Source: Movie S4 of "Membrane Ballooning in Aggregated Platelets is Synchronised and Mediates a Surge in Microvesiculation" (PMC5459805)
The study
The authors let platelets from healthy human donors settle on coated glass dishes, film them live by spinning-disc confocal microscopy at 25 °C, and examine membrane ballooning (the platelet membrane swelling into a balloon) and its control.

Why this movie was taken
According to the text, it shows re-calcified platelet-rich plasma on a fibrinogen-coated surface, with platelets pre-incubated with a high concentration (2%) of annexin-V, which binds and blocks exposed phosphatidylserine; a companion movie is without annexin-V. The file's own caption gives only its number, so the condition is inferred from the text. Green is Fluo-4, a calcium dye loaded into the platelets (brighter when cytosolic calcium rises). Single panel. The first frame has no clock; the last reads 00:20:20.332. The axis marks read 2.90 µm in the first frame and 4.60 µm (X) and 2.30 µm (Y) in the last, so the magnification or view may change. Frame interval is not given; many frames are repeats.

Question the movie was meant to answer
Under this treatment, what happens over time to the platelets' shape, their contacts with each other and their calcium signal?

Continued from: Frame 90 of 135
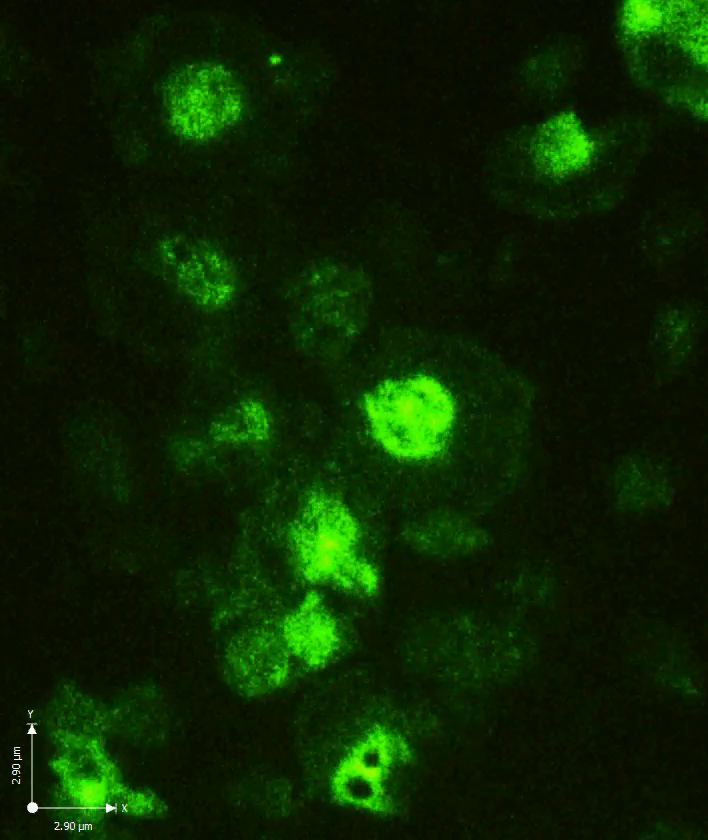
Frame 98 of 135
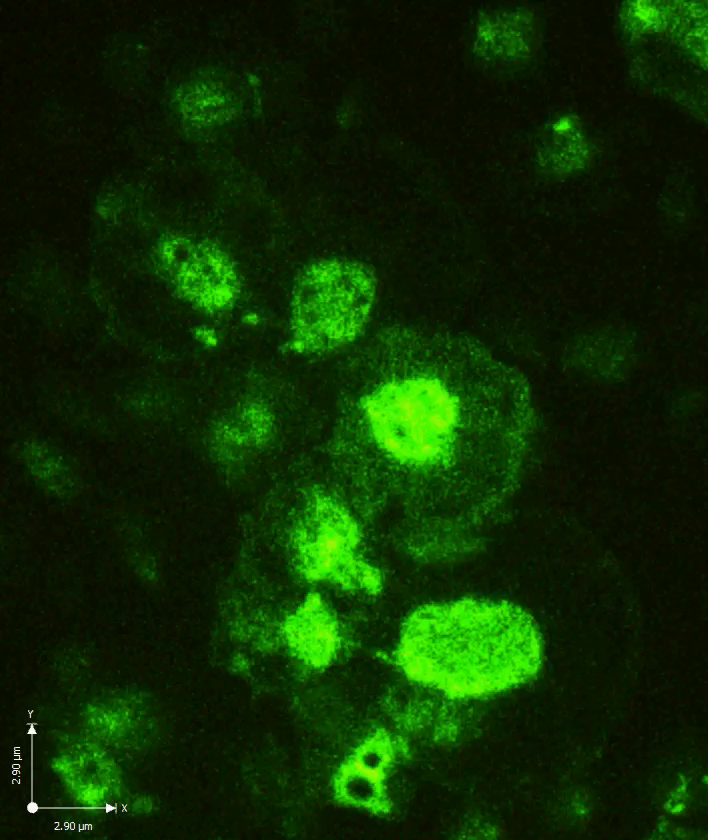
The smooth platelet now holds a high calcium signal through most of the interval instead of flaring and fading at once, suggesting longer release or added calcium entry, though it could have dipped between sampled moments. Its wide, faint skirt returns with the body's flare, which again favours its being this cell's own lamella. The body is slightly larger at the end, about 5.1 by 3.5 µm against 4.8 by 3.1 µm when it lit up, too small a gain to call ballooning.

The central platelet's lamella refills to about 7 µm, so its body-only state was not withdrawal. An intensely bright, 2.5 µm body briefly lies over it, probably a passing high-calcium platelet. The rounded body beside the knobbed platelet also disappears, leaving patchy lamella; a transient visitor is likelier than stable swelling.

The lower-left platelet surges, then falls to a small, dim body with little visible process, as lost calcium, partial detachment or a focus change could produce. The remaining bodies keep their spacing.

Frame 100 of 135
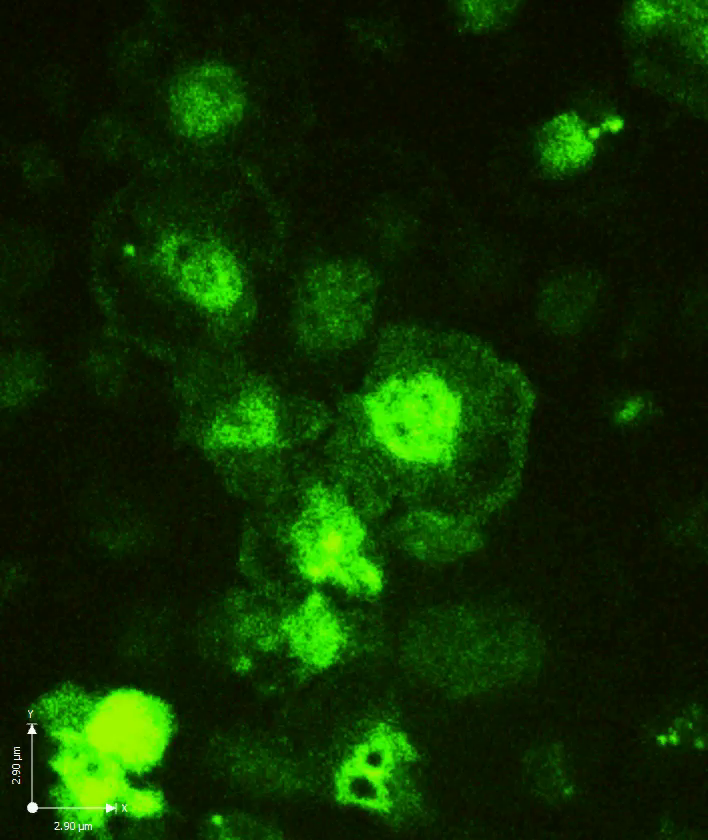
The platelets again swap calcium states. The smooth platelet ends its longer high phase, and its signal collapses to a dim haze that still fills the same roughly 5 µm outline. Pumping calcium back would dim the dye like this without reshaping the cell, so the slight gain in size I noted shows no sign of becoming ballooning.

The lower-left platelet surges at the same time and regains a process, so its low state was not lasting detachment. Beside it, a smooth, round body nearly 3 µm wide becomes one of the brightest in view. A dim body already lay there, so this is probably a touching neighbour sharing a calcium rise, though a balloon on the same platelet remains possible.

The platelet left of the central one refills its angular lamella. The upper-right platelet brightens and now carries two small beads on one side, perhaps a beaded filopodium or attached vesicles. The main bodies keep their spacing.

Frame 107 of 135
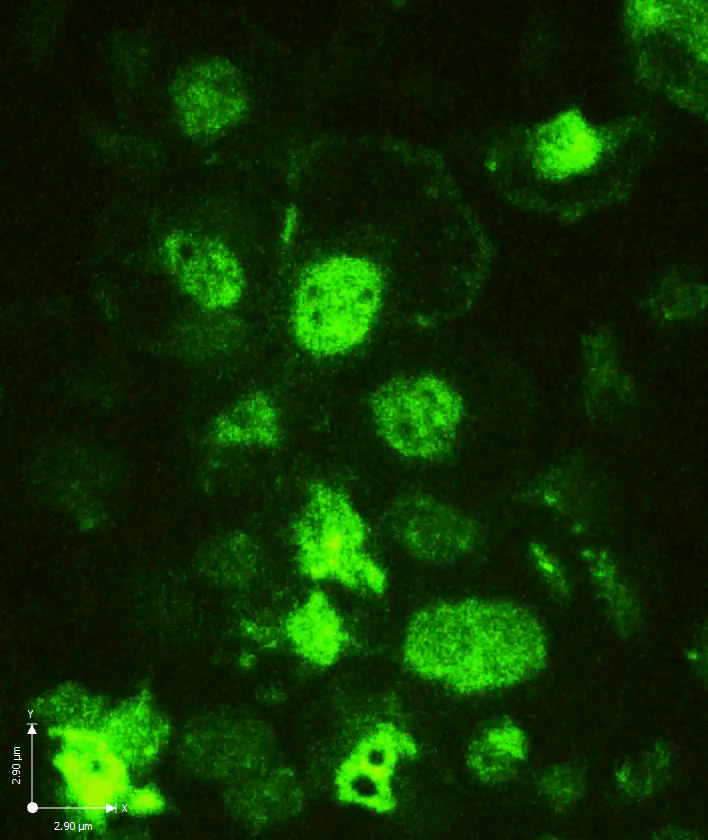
The platelets keep trading calcium states, and the upper platelet now has the clearest rise. Its body goes from faint to bright around several small dye-free spots, probably vacuoles or channels, and its one-sided margin lights up as an arc about 7 µm across. The same arc has appeared in its earlier flares, so dye refilling a standing lamella fits better than new ballooning. The central platelet runs the other way: its lamella fades, partly returns and fades again while the body dims in place, its first marked fall after a long high phase.

The smooth platelet recovers from its low, again filling about 4.9 µm without inflating. Beside the lower-left platelet, the round body drops to a dim, angular remnant, flares at full size and drops again while the adjoining body stays bright. That separate timing favours a touching neighbour over a balloon, and weakens a shared rise.

The upper-right platelet refills its skirt but loses its two beads, so they were transient attachments or processes. Bodies still keep their spacing.

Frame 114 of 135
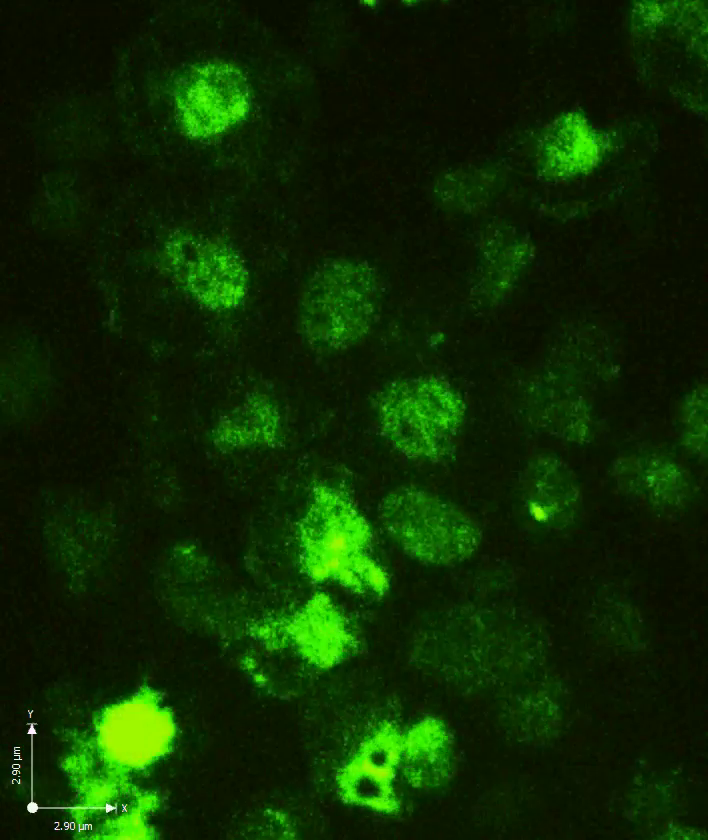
The platelets keep trading calcium states, with the strongest rise now in the round body beside the lower-left platelet. It goes from moderate, through a partial brightening, to the most intense signal in view, while the adjoining body becomes dimmer and patchy. The opposite changes again favour two touching cells. The round body stays a little under 3 µm wide with a spiky edge, so it is high in calcium without clear ballooning.

The smooth platelet briefly brightens as a sharper, narrower body about 4.3 µm wide, then collapses to a haze filling its former 5 µm outline. The narrowing is reversed at once, so a focus shift or calcium confined to the thick body is likelier than contraction.

A small body touches the smooth platelet's underside, then lies between it and the two-holed platelet, and ends against the latter, probably one loosely attached platelet changing contacts. The upper platelet dims, flares without its arc and dims again. The main bodies keep their spacing.

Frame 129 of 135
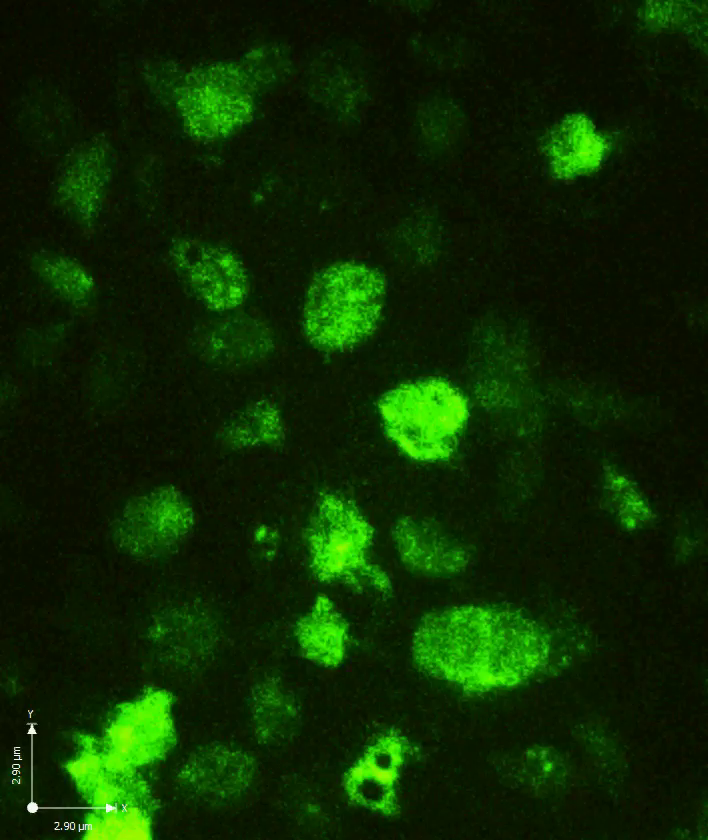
The platelets go on cycling calcium cell by cell, and the smooth platelet completes two flares: haze to bright, back to haze, then about as bright again with a stronger rim before partly fading. Such complete reversals again fit store release and pump-back. Its body stays about 4.7 to 5.3 µm long, so neither flare inflates it. The first flare shows a skirt about 9 µm across; the second does not.

By the end, the smooth, knobbed and upper-right platelets have bright bodies but little or no skirt. Such joint loss makes a slightly higher focal plane likelier than withdrawal, although each margin had followed its own cell's calcium before. The upper platelet, now an oval body whose margin is at most a faint trace, still rises and falls about twofold but no longer drops to its former lows, and its width stays near 2.8 µm.

The loose platelet leaves the two-holed one, and a small bright body touches the upper-left platelet only briefly. A growing number of dim bodies surrounds the group, probably platelets settling or drifting into view. Contacts form and break, while the main bodies keep their spacing.

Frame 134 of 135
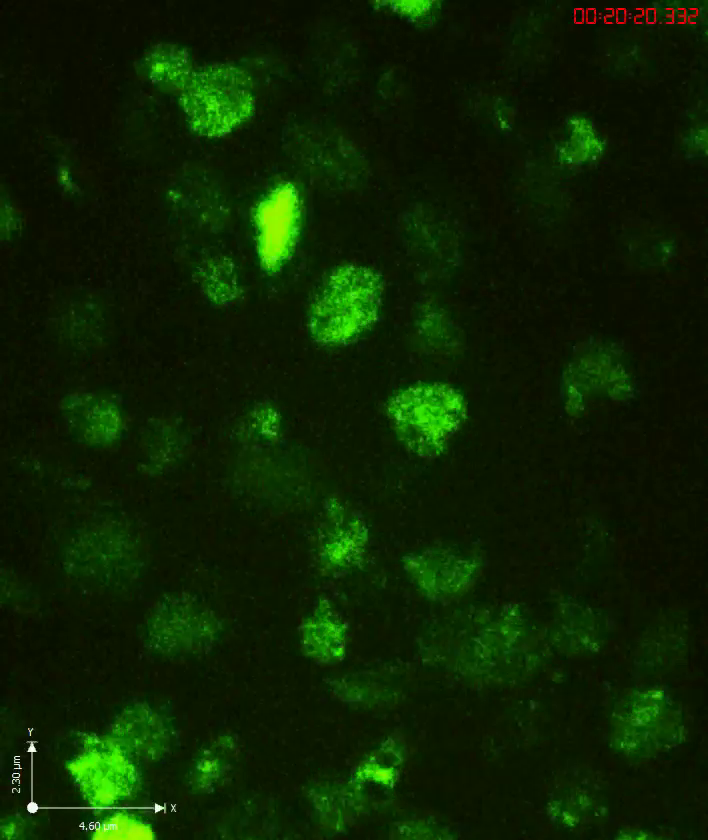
When the recording ends, about 20 minutes in by its clock, most platelets dim together: the smooth, knobbed and upper-right ones, the platelet just below the central one and the round body at lower left all fall in the last view, while the upper and central platelets hold. Several bodies also look smaller and no skirts are visible, so a shift in focus is at least as likely as a shared fall in calcium.

Before that, the smooth platelet holds its flare; afterwards it is a haze within its former 5 µm outline, without inflation. The round body at lower left peaks and then dims while the body beside it stays brighter, again fitting two touching cells. The platelet below the central one also loses its lower process from view; retraction or dye loss could explain that. The upper, oval platelet stays raised near 2.8 µm or slightly less.

Contacts remain brief: a bright round body against the topmost platelet disappears, and a very bright, elongated platelet appears near the upper one, probably newly arrived.

The axis labels changed with the arrow lengths, so sizes remain comparable. Overall, calcium spikes without clear ballooning or tightening into an aggregate. This is consistent with blocked phosphatidylserine limiting both, but only a matched movie without annexin-V can test that.

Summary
Platelets are cell fragments that bind fibrinogen through αIIbβ3, spread, and signal with calcium, usually by IP3-driven store release and pump-back. At the start (frame 1) a loose group of mostly compact bodies has uneven Fluo-4 signal. By frame 18 the platelets spike individually, and angular skirts suggest spreading. In other work, irregular spikes accompany spreading on fibrinogen, and thrombin can make calcium persistently high (PMC3445795). Here the balance shifts that way in some cells: of nine platelets followed, about three are bright at a time up to frame 33 and about seven after 66. The central platelet stays high from about 40 to 105, and the lower-left one from 50 to 131 with falls at 90 and 98, while the smooth platelet keeps flaring and falling to near darkness. Margins about 6 to 9 µm across repeatedly reappear around much smaller bodies, from early on (frames 9, 28, 33) to about 119, and some meet edge to edge. These are probably standing lamellae revealed by dye. In the last view (frame 134, 20 min 20 s, the only clock reading) most cells dim together and skirts are gone, perhaps a focus change. Many more dim platelets are then in view. The bodies never draw together.

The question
The movie answers partly. Calcium is clearest: changes in the nine platelets are on average uncorrelated between images, with at most a weak shared component, and there is no single burst, since frames 66, 78 and 83 are as widely lit as 54. There are only 56 different images, about 22 s apart if the clock began at frame 1 with even spacing, so fast spikes are undersampled. The brightest bodies also reach the top of the display range. Shape: many appear spread (frames 76, 100), while bodies flare without clear inflation; the smooth platelet lengthens from about 4.2 to 5 µm as it narrows, keeping an area near 12 to 13 µm². Contacts: margins meet and small platelets touch and leave, but no tight aggregate forms (frames 1 and 134). By contrast, in Movie S3, whose condition is not labelled, platelets with filopodia pack together and smooth, dye-filled swellings form. Fluo-4 does not mark membrane, and in Movie S2 large round bodies show in transmitted light with almost no fluorescence, so pale balloons are not excluded here. Any effect of annexin-V needs a matched control, and the condition itself is inferred.

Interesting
1. Touching platelets keep separate calcium rhythms. At lower left (frames 100 to 134), a round body and its neighbour often rise and fall out of step. Contact alone may not synchronise them, although a ballooned part of one platelet is possible. Moderately sure. Test: add a membrane dye and faster imaging, then repeat with P2Y12 or thrombin blocked.

2. Two dye-free holes, about 0.5 and 0.75 µm wide, keep their place in one platelet through many spikes (frames 1 to 131, one covered at 52). A clear hole also appears in the upper-left platelet by 52 and stays, and others show in the upper one from 54. They could be vacuoles or dilated open canalicular channels. Sure they persist, unsure what they are. Test: an extracellular dye should fill channels but not closed vacuoles; then use electron microscopy.

3. Margins usually brighten with their own cell body (rank correlation 0.5 to 0.8 in four platelets), but some bodies stay bright while margins vanish, as in the smooth platelet at 74, the upper one at 78 and several at 129. Neighbours kept their skirts at 74 and 78, so calcium confined to the body is possible there; late on, a focus shift is at least as likely. Low confidence. Test: z-stacks with a ratiometric calcium dye and an actin label.

